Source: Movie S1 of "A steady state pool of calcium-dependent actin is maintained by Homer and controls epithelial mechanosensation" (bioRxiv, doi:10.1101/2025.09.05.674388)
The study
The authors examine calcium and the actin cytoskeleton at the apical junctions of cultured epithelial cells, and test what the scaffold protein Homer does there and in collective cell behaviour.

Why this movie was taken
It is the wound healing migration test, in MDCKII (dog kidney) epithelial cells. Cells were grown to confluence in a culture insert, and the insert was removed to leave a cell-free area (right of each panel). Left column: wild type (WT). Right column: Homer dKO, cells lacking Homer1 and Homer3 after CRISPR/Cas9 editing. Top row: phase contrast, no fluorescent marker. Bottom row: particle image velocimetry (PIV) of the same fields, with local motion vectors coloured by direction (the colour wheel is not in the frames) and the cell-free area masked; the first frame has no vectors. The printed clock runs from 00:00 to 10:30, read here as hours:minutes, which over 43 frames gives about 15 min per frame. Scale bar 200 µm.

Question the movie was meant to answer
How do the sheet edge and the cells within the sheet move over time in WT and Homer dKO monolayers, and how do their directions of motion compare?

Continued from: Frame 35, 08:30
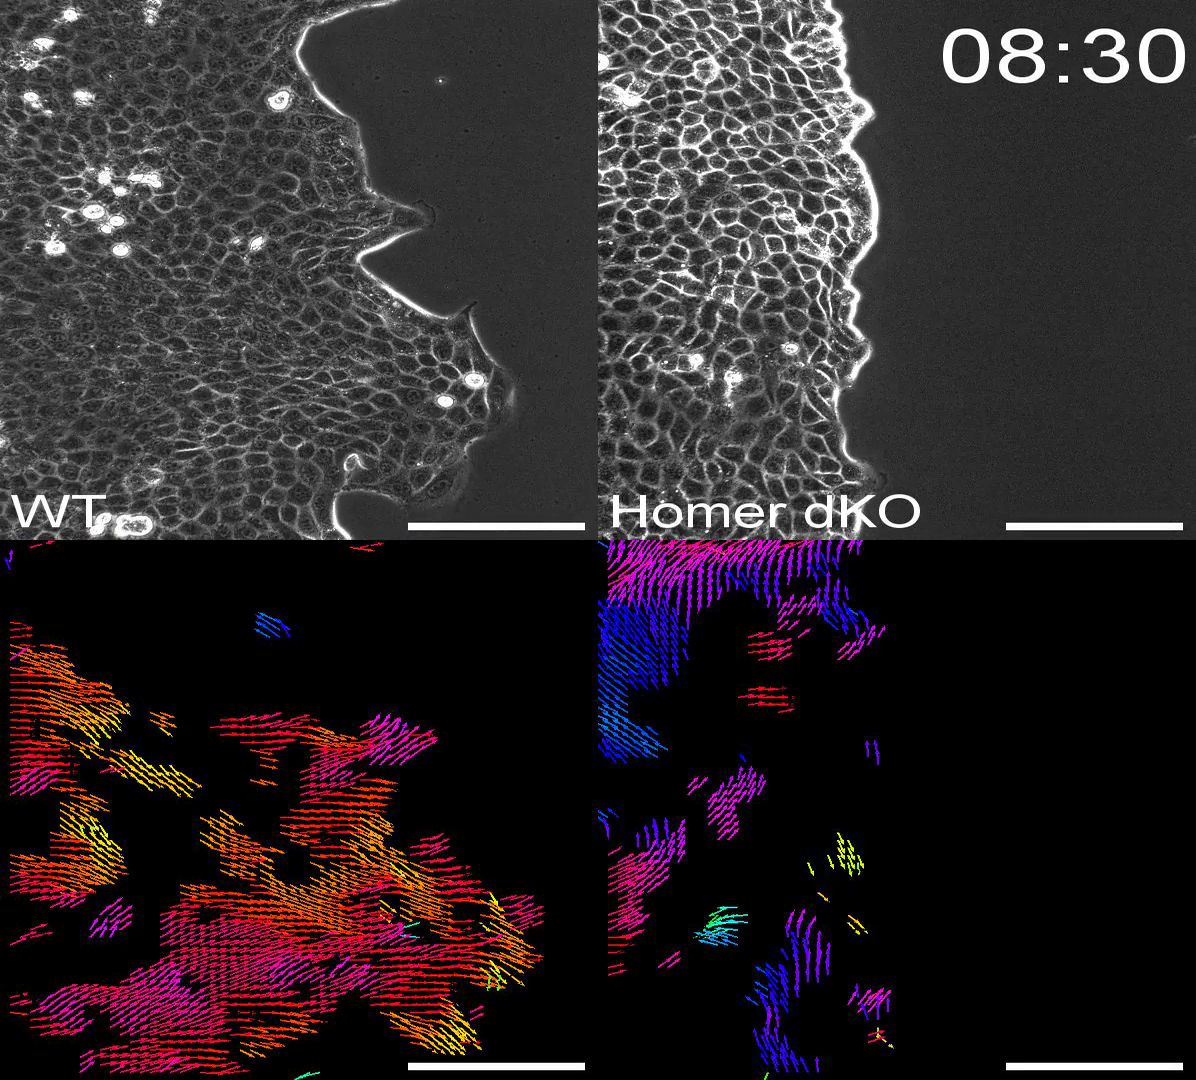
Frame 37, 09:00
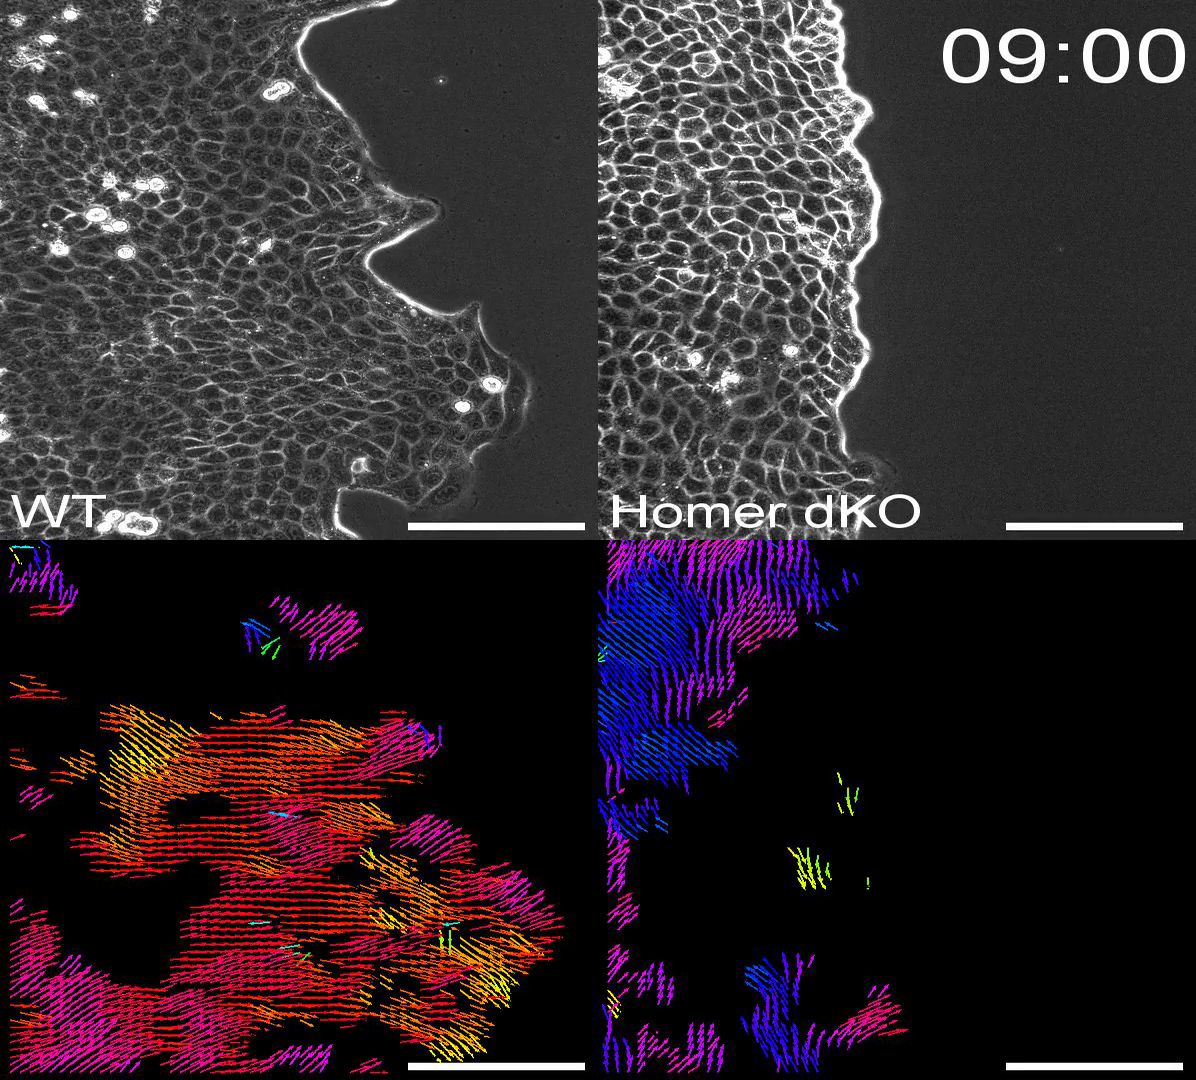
WT cells now unite the finger and lobe into one broad outflow. Followers behind the finger on the second margin's side run nearly along the edge toward it at 08:45, then turn obliquely outward by 09:00, when the stream reaches roughly 350 µm behind the finger tip. Yet the tip gains only about 15 µm, slightly less than before. The lobe gains about 15-20 µm behind a clear lamellipodium-like fringe, and deeper recruitment again fails to quicken either front. Behind the second margin, a bright body that had looked round turns two-lobed and vectors diverge around it. It was already elongated at 06:00-07:30, so this is probably a loosely attached cell or pair turning over, and a division at this moment is not established.

Homer dKO cells enlarge their interior domain, but most of it moves along the border or obliquely back. The youngest protrusion blunts, while the new lamellipodium beyond it gains another 15 µm or so, and now some followers behind it move outward although most still run along the border. Protrusion there thus begins to engage nearby cells, but the large domain remains unaligned with it.

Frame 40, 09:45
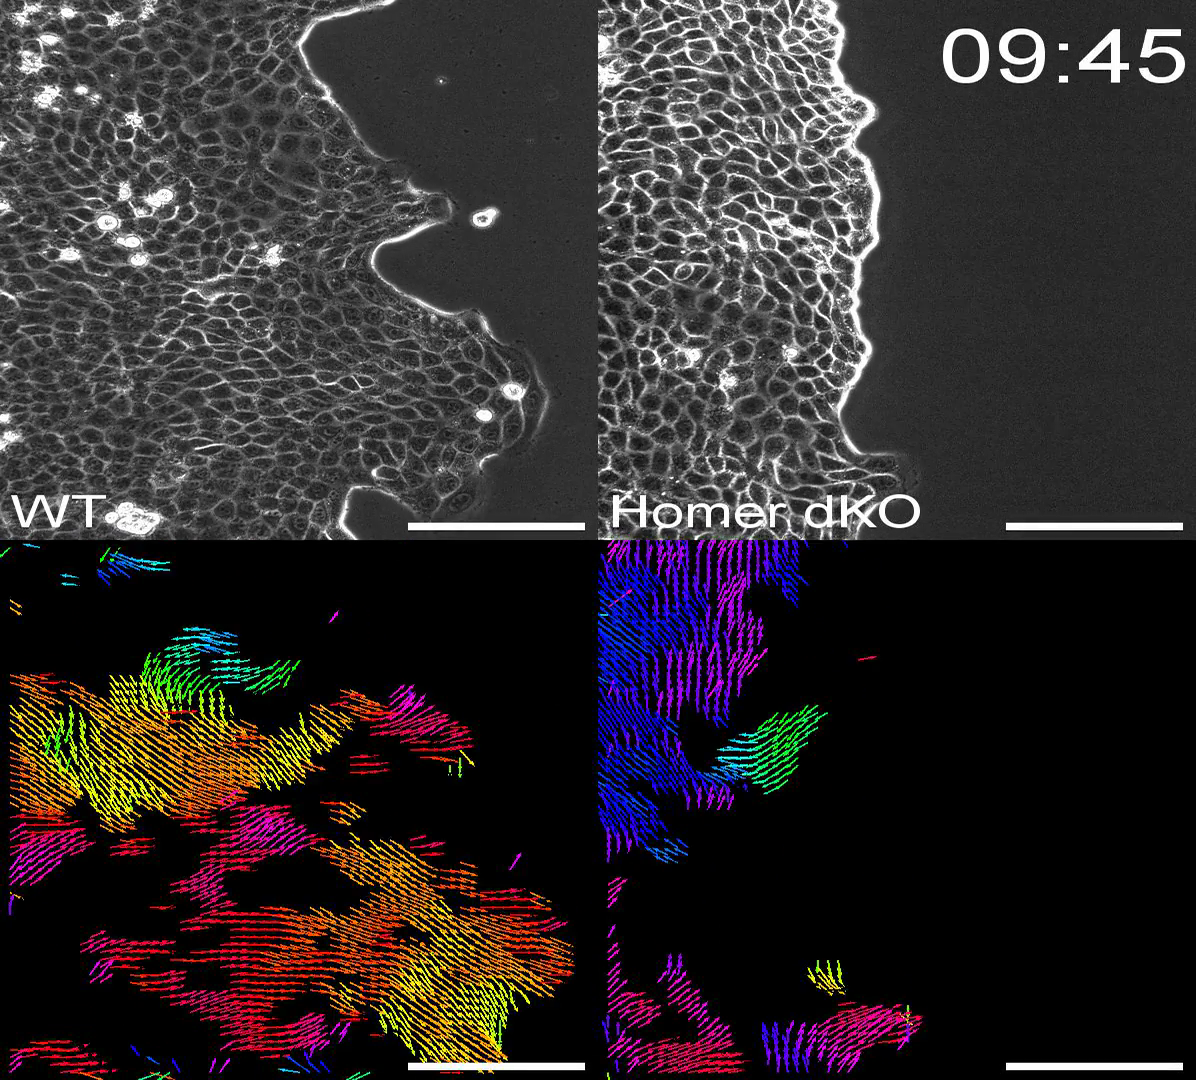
WT cells keep their broad outflow until about 09:30, then split it. By 09:45 a gap opens between the lobe's stream and the interior followers, many of which turn obliquely along the edge toward the lobe. Cells behind the stalled second margin curl back into the sheet before joining that flow, so inward motion alone is not unique to Homer loss. The lobe still gains about 20 µm and the finger about 10 µm, so both fronts probably rely mainly on local traction. The two-lobed body slides across the sheet toward the finger, and a similar one lies in the gap beyond the finger tip by 09:45. It was therefore probably loosely attached, and vectors around it say little about the cells beneath.

Homer dKO cells at the lamellipodial border protrusion extend about 20 µm further. Cells behind it become elongated toward the tip, and outward flow there persists through the interval, so local coupling can last. The interior domain still moves along the border or obliquely back, and a new inward-moving patch joins it as most of the margin stays put.

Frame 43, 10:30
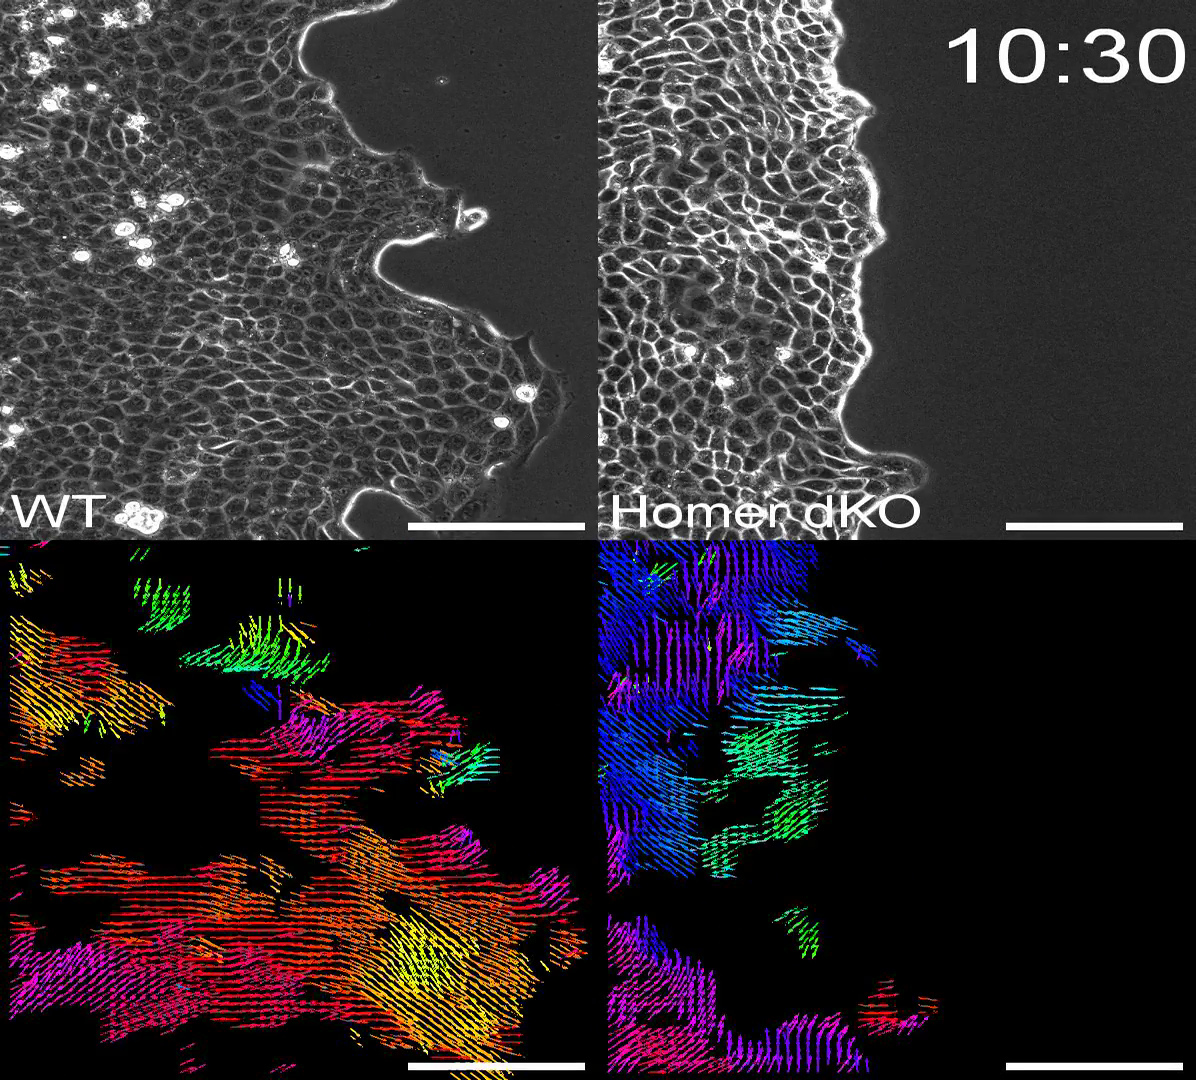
WT cells close the split I saw at 09:45: by 10:00 outward movement bridges it, and by 10:30 the finger and lobe share one outflow reaching more than 350 µm behind the lobe front. A deep interior patch then separates from it, and cells behind the second margin still turn back or along the edge while that margin stalls. The lobe, with its broad lamellipodium-like fringe, gains about 15-20 µm, bringing its total advance to roughly 340 µm, about 33 µm per hour. Inward vectors at the finger tip probably track the loose body drifting onto it, not retraction.

Homer dKO cells enlarge their inward-moving patch, which joins the interior domain and spreads along the margin without clear border retraction. Their lamellipodial protrusion extends another 10-15 µm and becomes a short finger, with cells drawn out in files behind its tip, as expected if a leader pulls its neighbours. Yet displayed outward flow behind it wavers and is small by 10:30, as most followers run along the border, so the coupling reaches few cells. Homer loss thus spares motility, local alignment and even late leader formation here; what probably fails is early, sustained recruitment of followers outward, although one field per genotype cannot prove it.

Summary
Removing the insert gives these MDCKII sheets a free edge. Advance requires border cells to protrude and pull on the substrate while followers align outward, probably guided by junctional tension, although neither force nor actin is imaged here. WT cells start at one site: a bulge at 00:15 becomes a lobe by 01:15, and outward movement then spreads backward, reaching the limit of the field, about 300 µm, by 03:15. In other MDCK strips, motion also spreads backward from the front, consistent with advancing cells pulling on and polarising followers (PMC5990758). A second margin joins by 04:15 but stalls around 07:00, while a finger led by one ruffling cell sharpens from 07:30 and merges its outflow with the lobe's by 08:30. By 10:30 the lobe has gained roughly 340 µm. Homer dKO cells move from the start, in opposed patches that merge into large domains, moving on balance along the border in one direction for almost the whole movie, partly outward at times (05:00, 07:45) and partly inward at the end. An early lamellipodium on their bulge is lost by 02:15, and most of the margin gains only a few tens of micrometres. A lamellipodial protrusion appearing by 08:30 is the main late advance.

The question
The movie answers this clearly as description but only partly as a test of Homer. WT edges advance unevenly, through a lobe and finger, with followers mostly heading outward or converging obliquely on them (03:15, 06:30, 08:00, 10:30). The dKO edge barely advances, yet its cells are not still: over the whole field they average about 14 µm per hour against about 16 in WT. The difference is direction. Net outward movement averages about 14 µm per hour in WT but only about 2 in dKO, whose net drift runs along the border at about 7 µm per hour. Regions without vectors do move slowly. The contrast is not absolute: dKO cells sometimes align outward, and some WT cells turn back (09:45). One field per genotype, no rescue and different starting cell size and shape leave the cause open.

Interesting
1. The dKO protrusion extends about 70 µm from 08:00 to 10:30, at 25-30 µm per hour, near the WT lobe's average of 33, with cells stretched in files behind it. Homer loss may impair starting or sustaining outgrowths more than protrusion itself. Low confidence, as this is one event. Many edges with live actin imaging, traction force microscopy and Homer rescue would test it.

2. WT lobe pace does not follow how many distant cells move outward: interval by interval from 01:30 the two are uncorrelated, although the burst at 06:15 coincides with the widest outflow. Border traction or spreading may set front speed, with followers mainly maintaining supply. Moderate confidence in the pattern, low in the cause. Locally inhibiting Rac in front cells, or laser-cutting the sheet behind them, would separate these.

3. dKO cells start about a quarter larger and more elongated than WT (roughly 600 against 480 µm²), then become compact and polygonal by 06:30 while their outlines brighten further. A sheet that moves without spreading could pack and thicken in this way, and altered junctional tension could add to it. Higher density slows MDCK sheets (PMC5990758), so the lower starting density does not readily explain poor advance. Low confidence, since focus also affects phase contrast and cell sizes come from rough outlines. Density-matched 3D imaging, junction ablation and apical calcium recording would test it.

